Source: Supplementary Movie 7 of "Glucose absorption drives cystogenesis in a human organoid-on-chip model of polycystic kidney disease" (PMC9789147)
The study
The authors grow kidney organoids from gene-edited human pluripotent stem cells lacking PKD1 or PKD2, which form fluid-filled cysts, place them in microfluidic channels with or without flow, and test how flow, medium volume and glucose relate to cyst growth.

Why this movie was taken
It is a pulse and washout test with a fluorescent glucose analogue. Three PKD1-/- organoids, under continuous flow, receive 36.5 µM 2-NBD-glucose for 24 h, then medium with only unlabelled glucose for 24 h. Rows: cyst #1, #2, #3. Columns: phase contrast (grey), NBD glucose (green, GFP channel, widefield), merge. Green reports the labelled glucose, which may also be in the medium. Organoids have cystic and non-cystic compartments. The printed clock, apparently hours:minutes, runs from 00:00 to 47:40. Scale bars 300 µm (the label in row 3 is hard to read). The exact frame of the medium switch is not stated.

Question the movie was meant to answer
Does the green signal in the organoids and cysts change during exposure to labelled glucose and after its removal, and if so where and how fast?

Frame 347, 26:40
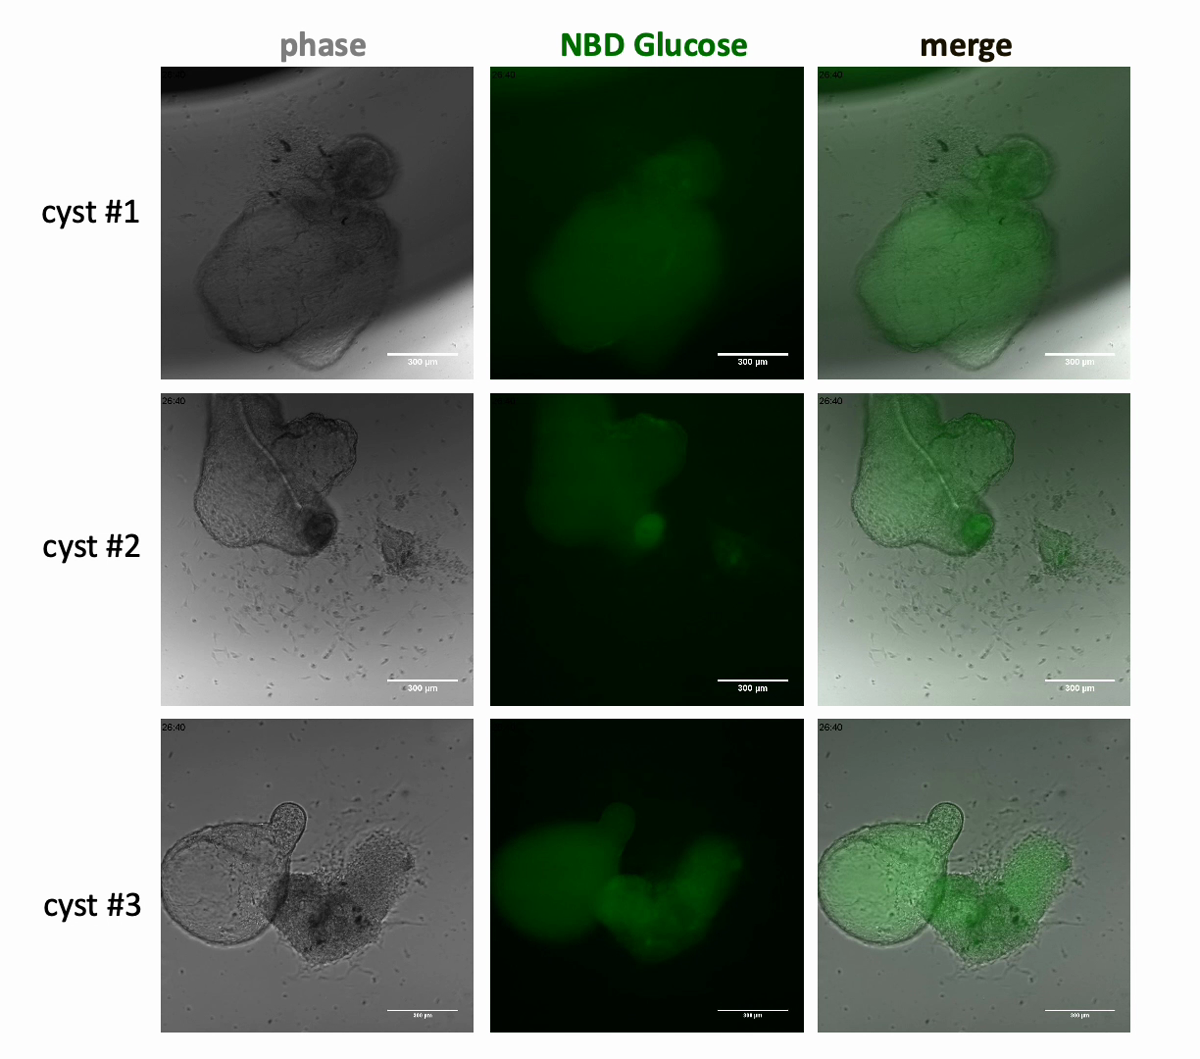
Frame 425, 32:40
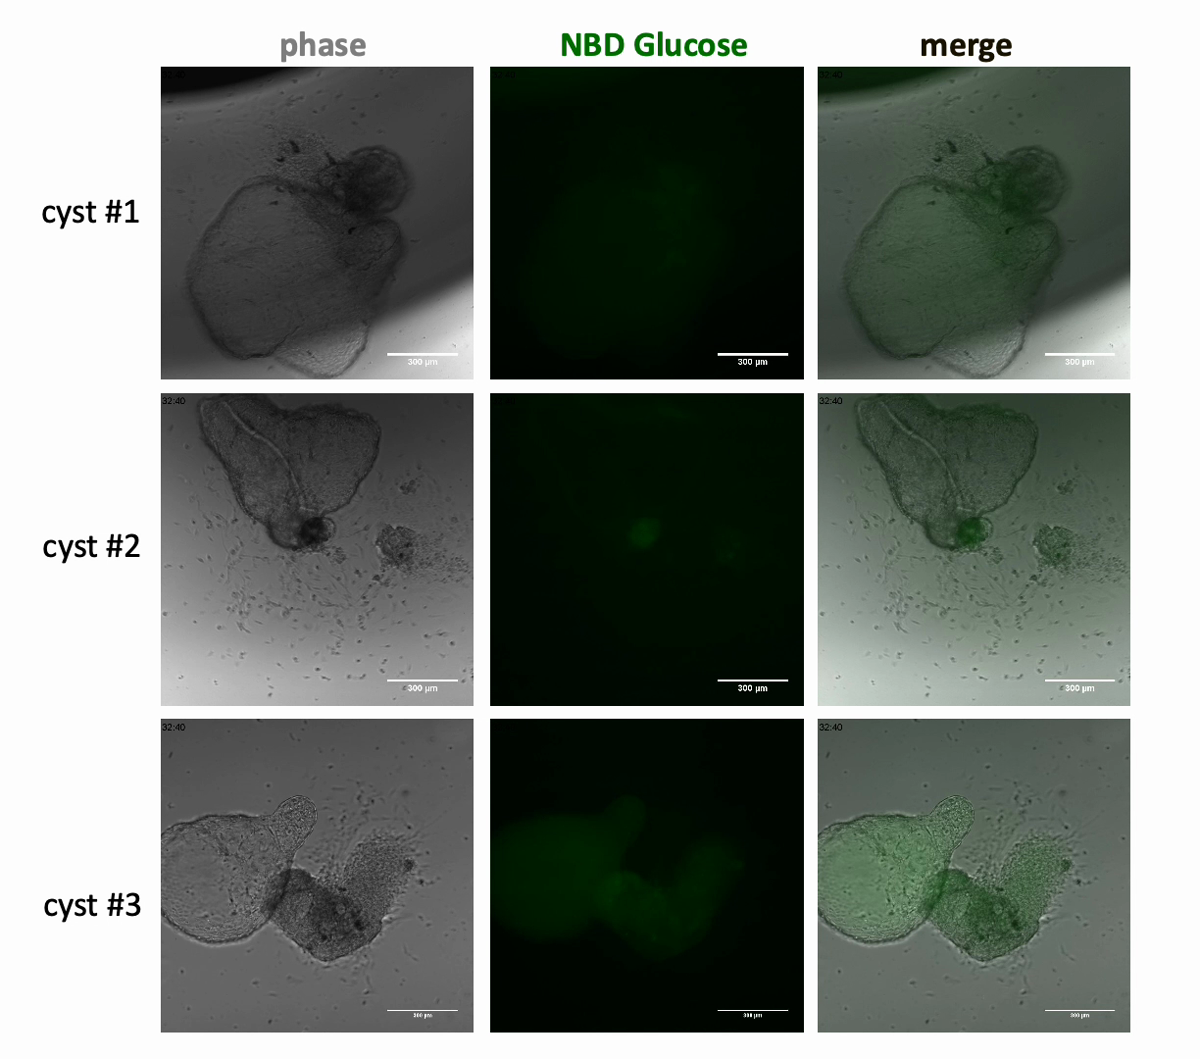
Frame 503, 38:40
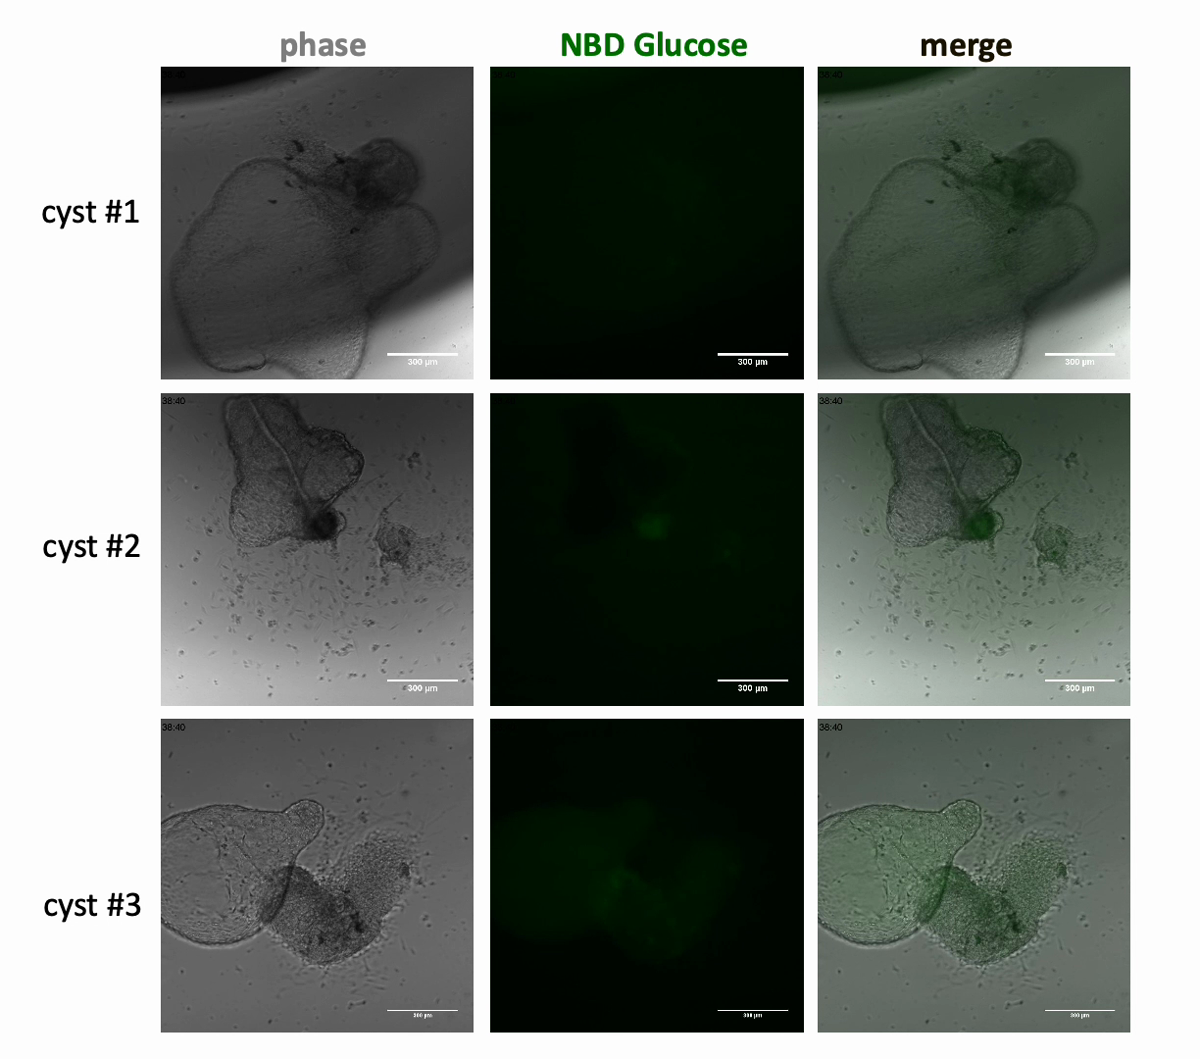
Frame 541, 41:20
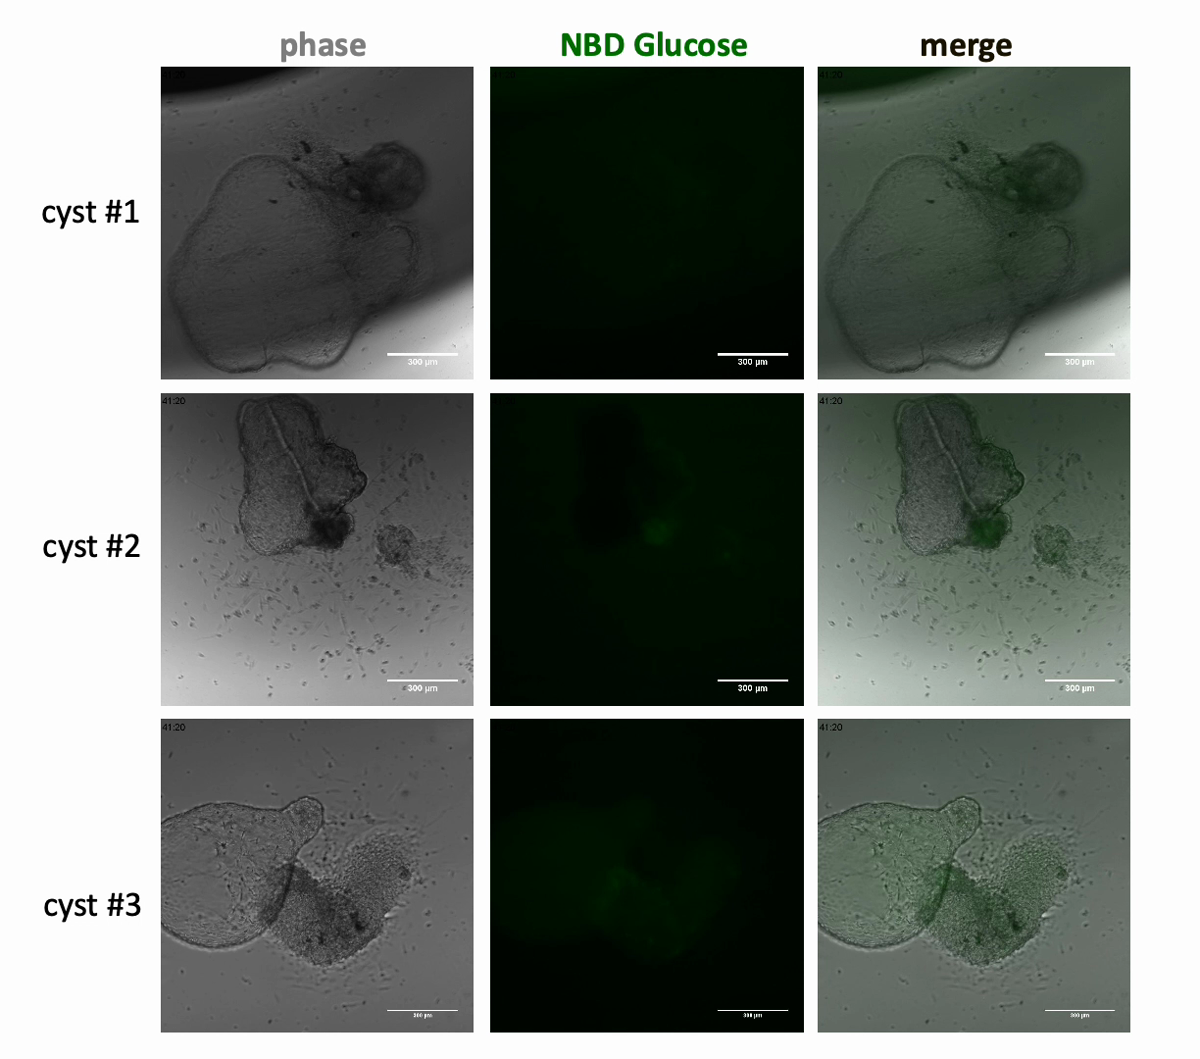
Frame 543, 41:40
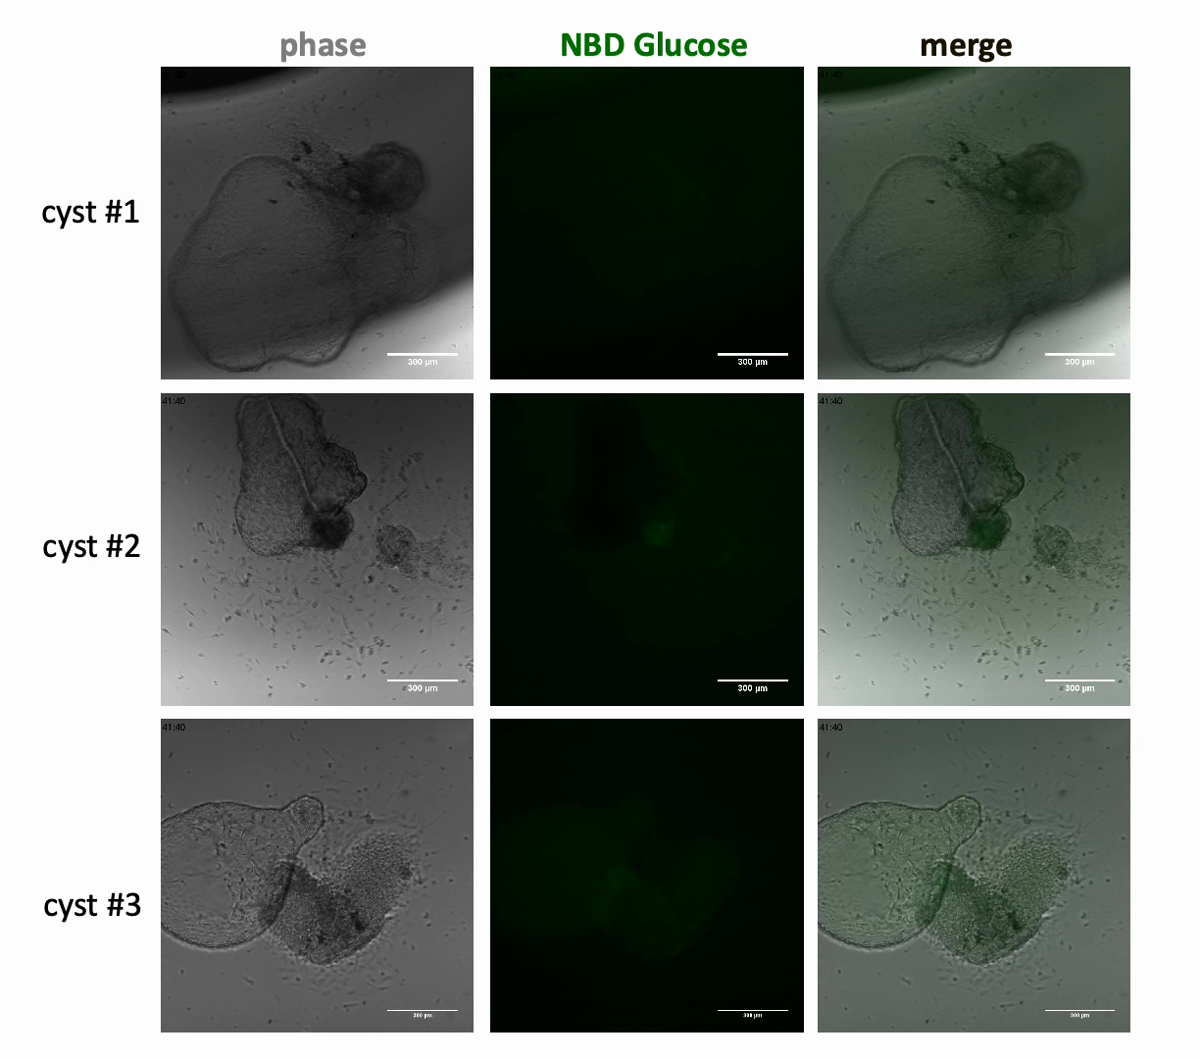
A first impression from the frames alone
Cyst #3 clears label more slowly than larger cyst #1 and lobed cyst #2, against simple size scaling. Seen: the glow halves in about 2 to 4 h in #1 and #2 but about 6 h in #3, which keeps a trace late. Cyst #1 looks as large as or larger than #3. Established: with equal wall permeability, a larger lumen should clear more slowly because its surface-to-volume ratio is lower. Inference: the walls or transporters differ between cysts of the same genotype. Walls of #1 and #2 look thin and stretched in phase, so permeability may rise with stretch; alternatively, cellular label in the large dense part of #3 could feed its cyst. Swelling of #3 from about 500 to 535 µm by 32:40 would lower the depth-summed signal by only about 13% if it were spherical, so dilution explains little of that decay.

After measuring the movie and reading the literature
One kidney cyst empties its dye more slowly
After a glowing sugar was rinsed away, one smooth round cyst in a lab-grown kidney organoid lost its glow about half as fast as a larger, lobed cyst. Part of the apparent gap is swelling, and three cysts cannot show why the rest exists.

When labelled glucose is rinsed from the channel, each of three PKD1-/- cysts briefly glows against dark medium and then fades. The first reader saw cyst #3 fade more slowly than the larger cyst #1 and lobed cyst #2, opposite to what size alone predicts. The tests that would give a cause (depth, surface area, an inert dye, junction or transporter staining, bleaching controls) cannot be run on these movies.

The fading difference is seen in 1 of 3 cysts. Frames are 20 minutes apart and the display composites almost linearly. Half-times in fixed central regions are 3.0-4.0 h in #1, 2.0-2.7 h in #2 and 5.3-6.3 h in #3 across backgrounds. Moving the start from 26:40 to 30:00 widens #1 and #2 to 2-4.3 h but leaves #3 at 6.3-6.7 h. Starting at 26:20 breaks the order, because rows 1 and 2 still held labelled medium. Row 3 medium cleared first, so slow rinsing does not explain the slowest cyst.

The gap was overstated. The reader corrected #3 for swelling but not #1, which grew from about 772 to 890 um in four hours. Summing label over the cyst gives 4.7 h for #1 and 7.7 h for #3, a 1.6- to 2-fold difference. #2 is cut by the frame and ends darker than medium, so its value is soft.

Loading partly agrees. With tracked regions the ratio to medium relaxes in 1.5 h in #1 and about 5 h in #3. #2 goes against a single exchange rate: it stalls near 0.55 while loading, yet clears quickly.

The mechanisms remain inference. Stretch is weakened: #2 clears fastest without gaining visible area. Feeding from dense tissue is weakened: it clears sooner than the cyst. Wall permeability may differ, but #1 and #2 are lobed or folded and an Ibidi VI 0.4 channel should flatten such wide cysts, so extra surface could account for the order. Widefield light also mixes lumen with wall, where the paper's confocal image shows most label.

Movie 8 shows no slow cyst: its single PKD2-/- cyst, about as large as #3, halves in about 1.4 h. Rates vary and do not follow size in four cysts.

The paper says only that label disappears rapidly and plots no decay. Shape-linked permeability is known in pancreatic organoids, and 2-NBDG is an unreliable transport reporter in T cells. What is left is a small, underpowered difference between cysts: a caution against quoting one washout rate.

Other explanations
1. Swelling dilution in #1. Seen and partial: correction moves #1 from 3-4 h to 4.7 h, but #3 also moves, to 7.7 h. Sole cause 0.05.

2. Geometry: lobes and folds raise surface-to-volume in #1 and #2, and the channel caps height. For: outlines, slide type. No depth data; untested. Sole cause 0.35.

3. Stretch raises permeability. For: #1 swells most. Against: #2 clears fastest with no net gain in visible area, and #3 is smooth and round. Wall thickness not resolved. 0.1.

4. Dense tissue feeds cyst #3. Against: dense part clears faster (whole 5.0 h, lobes 3.7-4.7 h) than cyst (7.7 h whole, 5.7-6.3 h ROI), with no hold-up towards the contact. For: the dense part keeps a late residue (22-23% at 20 h). Brightness is not concentration. 0.1.

5. Local flow. Against: row 3 medium clears first, yet its cyst is slowest. Local shear unknown. 0.1.

6. Bulk leak or volume cycling in #1 and #2. For: shapes jump and shrink; the paper reports fluctuating cysts. Against: the main #1 decay occurs while it grows. Contributor 0.2.

7. Bleaching or unequal light dose. Settings per field are not given; untested directly. Loading order in #1 and #3 argues against it as sole cause. 0.05.

8. Background bias. Real for #2; does not change #3 being slowest once each medium has cleared. 0.03.

9. Wall-cell rather than lumen label differs between cysts. For: a check. Against: the #3 profile is domed rather than rim-bright, though blur could hide a rim. Untested. 0.15 as contributor.

Items overlap and are not meant to sum to one.

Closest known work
Nearest: PMC12807866 (opened, passages): in pancreatic organoids, spherical ones exclude 10 kDa dextran and branching ones are leaky. Same: permeability differs between organoids and tracks lumen shape; here the round cyst is slow and 2 of 2 lobed ones fast. Differs: tissue, large tracer, entry not exit, culture-defined classes. Left as new: only a per-cyst rate difference for a small solute in three PKD1-/- cysts, cause unknown.

PMC9789147 (source, opened): same movie, rapid washout stated; no rates or comparison between cysts.

PMC9420851 (opened, passages): rhodamine 123 transport into kidney organoid tubules varies with maturity and tubule type. Differs: MDR1 secretion, 20 min, no cysts or washout.

PMC7116014 (opened, passages): 2-NBDG labelling in T cells does not follow glucose transport; a caution against reading rates as SGLT2 or GLUT activity.

PMC9079111 (abstract opening only): propidium iodide permeability assay in intestinal organoids.

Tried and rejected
Threshold masks on green failed after about 30-32 h in rows 1 and 2; replaced by fixed-box sums and hand outlines. Row 2 sums are not conserved because the cyst leaves the frame. Fixed-ROI loading fits failed in a second row 3 region and were unstable in row 2; tracked regions fixed row 3 but not row 2. A common 26:20 start was rejected for rows 1 and 2 because medium had not cleared. Automatic scale-bar detection worked only for row 2; rows 1 and 3 show bars of about the same length by eye, so one scale was used. Searches found no report of size-related clearance in kidney cysts, but cover titles and abstracts only.

